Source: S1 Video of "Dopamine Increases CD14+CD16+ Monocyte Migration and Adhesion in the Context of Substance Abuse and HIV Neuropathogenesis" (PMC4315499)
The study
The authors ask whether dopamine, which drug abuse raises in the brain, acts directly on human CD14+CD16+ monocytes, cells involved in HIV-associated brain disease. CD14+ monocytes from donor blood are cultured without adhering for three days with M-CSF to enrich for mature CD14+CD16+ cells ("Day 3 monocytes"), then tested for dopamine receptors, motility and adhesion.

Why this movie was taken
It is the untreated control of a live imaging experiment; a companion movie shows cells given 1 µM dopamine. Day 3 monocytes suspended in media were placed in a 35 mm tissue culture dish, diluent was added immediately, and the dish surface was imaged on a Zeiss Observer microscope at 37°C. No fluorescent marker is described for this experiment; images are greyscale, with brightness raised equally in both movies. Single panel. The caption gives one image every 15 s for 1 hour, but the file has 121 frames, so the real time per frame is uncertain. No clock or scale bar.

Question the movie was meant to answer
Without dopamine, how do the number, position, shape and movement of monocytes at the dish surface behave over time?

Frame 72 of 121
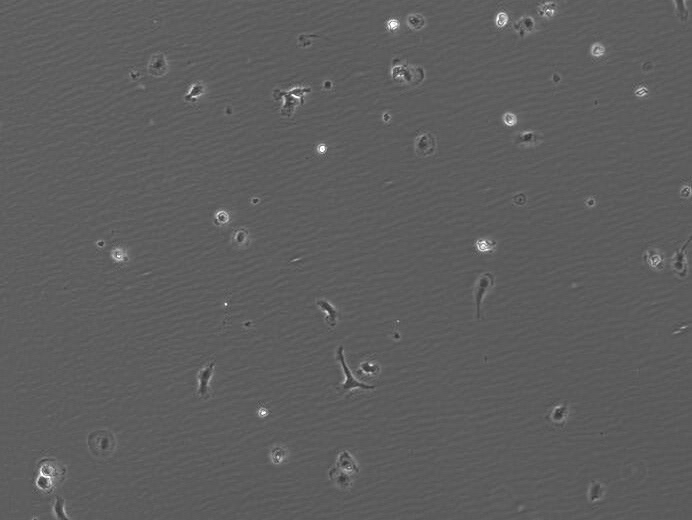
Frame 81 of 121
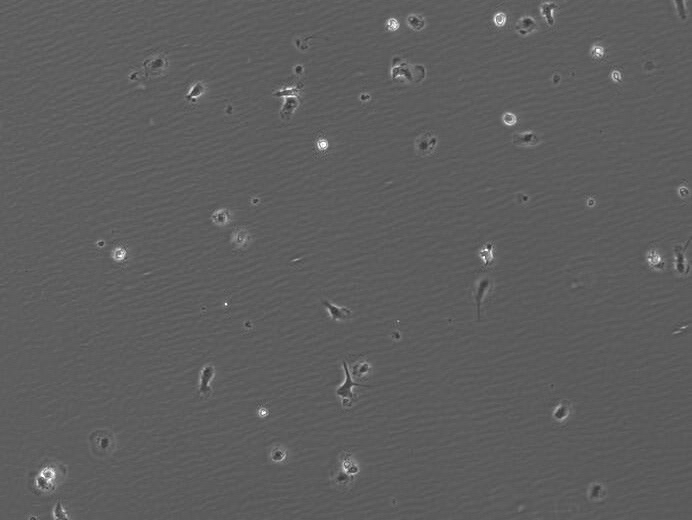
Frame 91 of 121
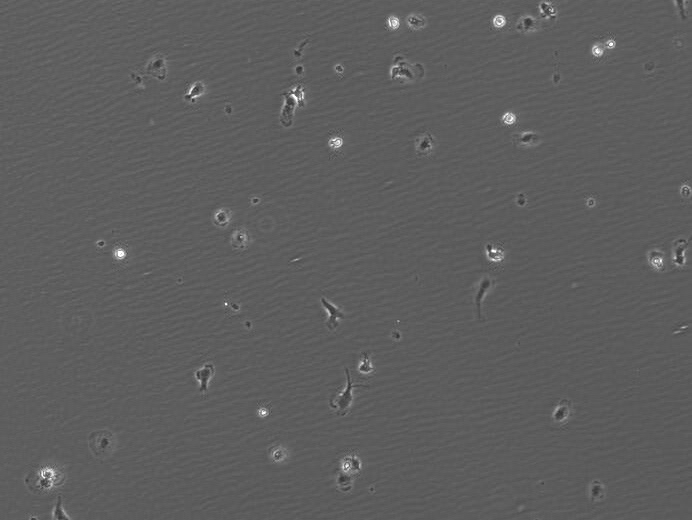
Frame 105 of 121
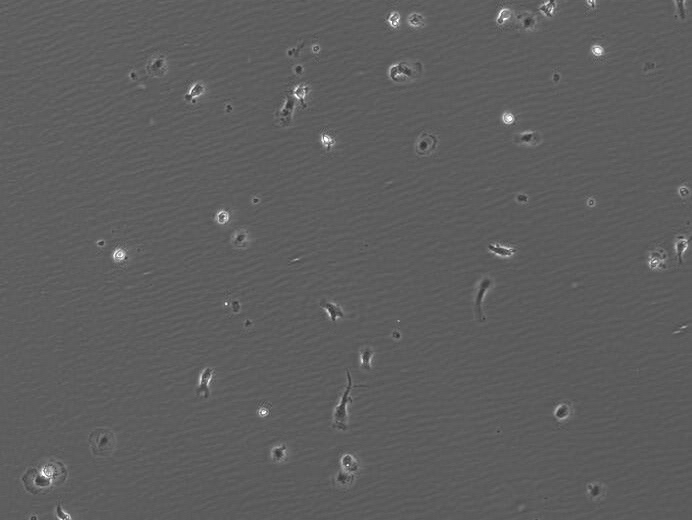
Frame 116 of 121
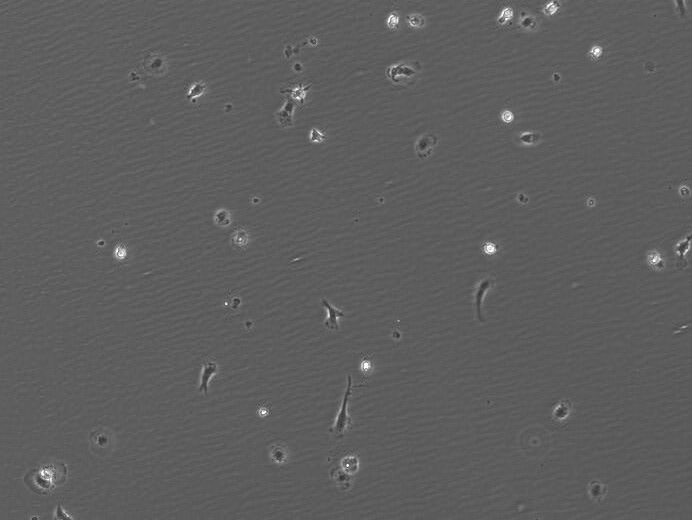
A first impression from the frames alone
Contacting monocytes separate and extend or move in opposite directions, resembling contact inhibition of locomotion. Seen: after long contact, the three-cornered cell withdraws the arm beside its partner and its body moves down, while the partner puts a lobe on its far side and steps up by about frames 103-105. In the arch pair, the neighbour elongates downward from about 72-93 while the arch collapses to its upper side. Established: contact inhibition of locomotion occurs in other macrophage-type cells. Inference: contact may provide the missing polarity cue, which would explain why the clearest crawler here comes from a pair. The partner later rounds and slips back, and the current is a weak alternative only for upward or leftward movement.

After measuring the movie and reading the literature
One monocyte pair parts; repulsion is not shown
Of the two touching monocyte pairs named, one comes apart with one cell crawling directly away while its partner ends where it began, the other stays joined, and a cell that touched nobody polarised and crawled too, so contact is not needed, while whether contact steers direction stays untested.

When monocytes land on a dish they spread, some polarise, and a few crawl. The question is whether touching a neighbour sets the direction, as in contact inhibition of locomotion.

The decisive test, direction after true contact in many pairs, could not be done well: these two movies hold too few clear partings. What follows is one pair in detail plus weak population tests.

Seen. Below centre, two cells landed side by side and stayed adjacent until about frame 83, roughly 38 minutes if frames are 30 s apart, as matching Fig 6A suggests. The former bow cell grew a lobe on its free side, thinned the arm beside its partner to a fibre, and its body moved 26 px almost straight away. Drift was about 3 px. The partner first put a lobe towards the bow cell, then one away, stepped up 9 px and slipped back, ending about 2 px from its start. So 1 of 2 cells left. The arch pair changed shape as described but stayed one connected object in all 60 frames from 61 to 120. So 1 of 2 pairs parted.

Contact as the missing polarity cue is contradicted: a cell about 75 px from any neighbour polarised untouched and crawled 29 px at a similar rate, and another isolated cell polarised later. Cells near a neighbour were not more often movers (2 of 12 v 1 of 14; dopamine 8 of 41 v 5 of 23). Against this, the longest mover in each movie was a near cell.

Contact as a steering cue is undecided. A scan of parted outlines gave no bias away (16 events, 32 values, mean -0.5 px, p=0.62), with 1 value over 5 px away, the bow cell, and 4 towards. But by eye many of those events were halo-joined neighbours, and the scan missed a dopamine pair that does part. A random-direction null gave slightly greater separation in dopamine (p=0.037 and 0.055) but the opposite sign for control cells 22-40 px apart; windows share cells and are uncorrected.

Inferred: the bow cell is an ordinary crawler leaving by chance or by its only free side. Mechanism is untested.

Fly macrophage repulsion is quick, mutual and absent against a static cell, unlike this event. The source paper counts settling cells and shows nothing on contact in the passages and figures viewed. Searches found no open human monocyte study. This is one suggestive pair, not a demonstrated behaviour.

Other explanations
1. Contact inhibition of locomotion, active retraction and repolarisation. For: bow cell order of events; dopamine pair near (220,330) touching at f10-18 and apart by f36; dopamine separation slightly above random. Against: about 38 min of contact; the cells landed side by side rather than colliding; partner lobe towards the bow cell; partner net shift about zero; arch pair stays joined; control 22-40 px goes the other way. About 15%.
2. Steric exclusion: a cell spreads only where the neighbour is not. Fits the wrapped shapes and free-side protrusion in both pairs; not separable from chance here. Included in the 70%, roughly half of it.
3. Partner losing adhesion: it is round and bright by f115-121, so its step and slip may not be a response. About 10%, partner only.
4. Current or stage drift: about 3 px for specks, and small particles drift up and left while the bow cell moves down. Rejected for the bow cell; may add to the partner's upward step. About 3%.
5. Segmentation or focus artefact: rejected for the bow pair, seen by eye. About 2%.

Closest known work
Nearest: PMC4398973 (opened in passages). Drosophila macrophages collide, retract together and separate in a stereotyped sequence. Same: macrophage-type cells, retraction then parting. Differs: minutes, both partners respond, and no repulsion after hitting a static cell or a cell's rear; here contact lasts tens of minutes after landing side by side and one cell leaves.
PMC8321020 (opened in passages): direction change of fly macrophages after contact, 24 control interactions; the kind of test needed.
PMC12157663 (opened in passages): cultured microglia, brief process contacts read as contact-dependent repulsion.
PMC4761371 (opened in passages): review of steps and types; no human monocytes in the passages read.
Left as new: only that one human monocyte pair parts in this way; n=1 here and not a demonstrated effect. Title/abstract searches found no paper on contact inhibition between human monocytes.

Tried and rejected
Drift and repeated-frame checks: too small to matter. Moving particles 30 and 43 and other debris removed by hand. Pair 31/98, 'moved 88 px', is a tracking jump, removed. Whole-track angles: control <25 px mean cos -0.32, n=2; dopamine <25 px 0.31, n=8, p=0.22; 25-40 px 0.38, n=10, p=0.087; >40 px about 0. The release scan's null (p=0.62) was downgraded after viewing its events. The p=0.013 for motion TOWARDS neighbours after dropping the bow pair is post hoc and unreliable for the same reason. The dopamine p=0.037 for separation is not claimed: it is uncorrected, on shared cells, mostly pairs not in contact, and contradicted by the control. The longest dopamine crawler (63) leaves its group, then turns back and touches another pair. Its '5 px neighbour' was a split detection, corrected in a check.

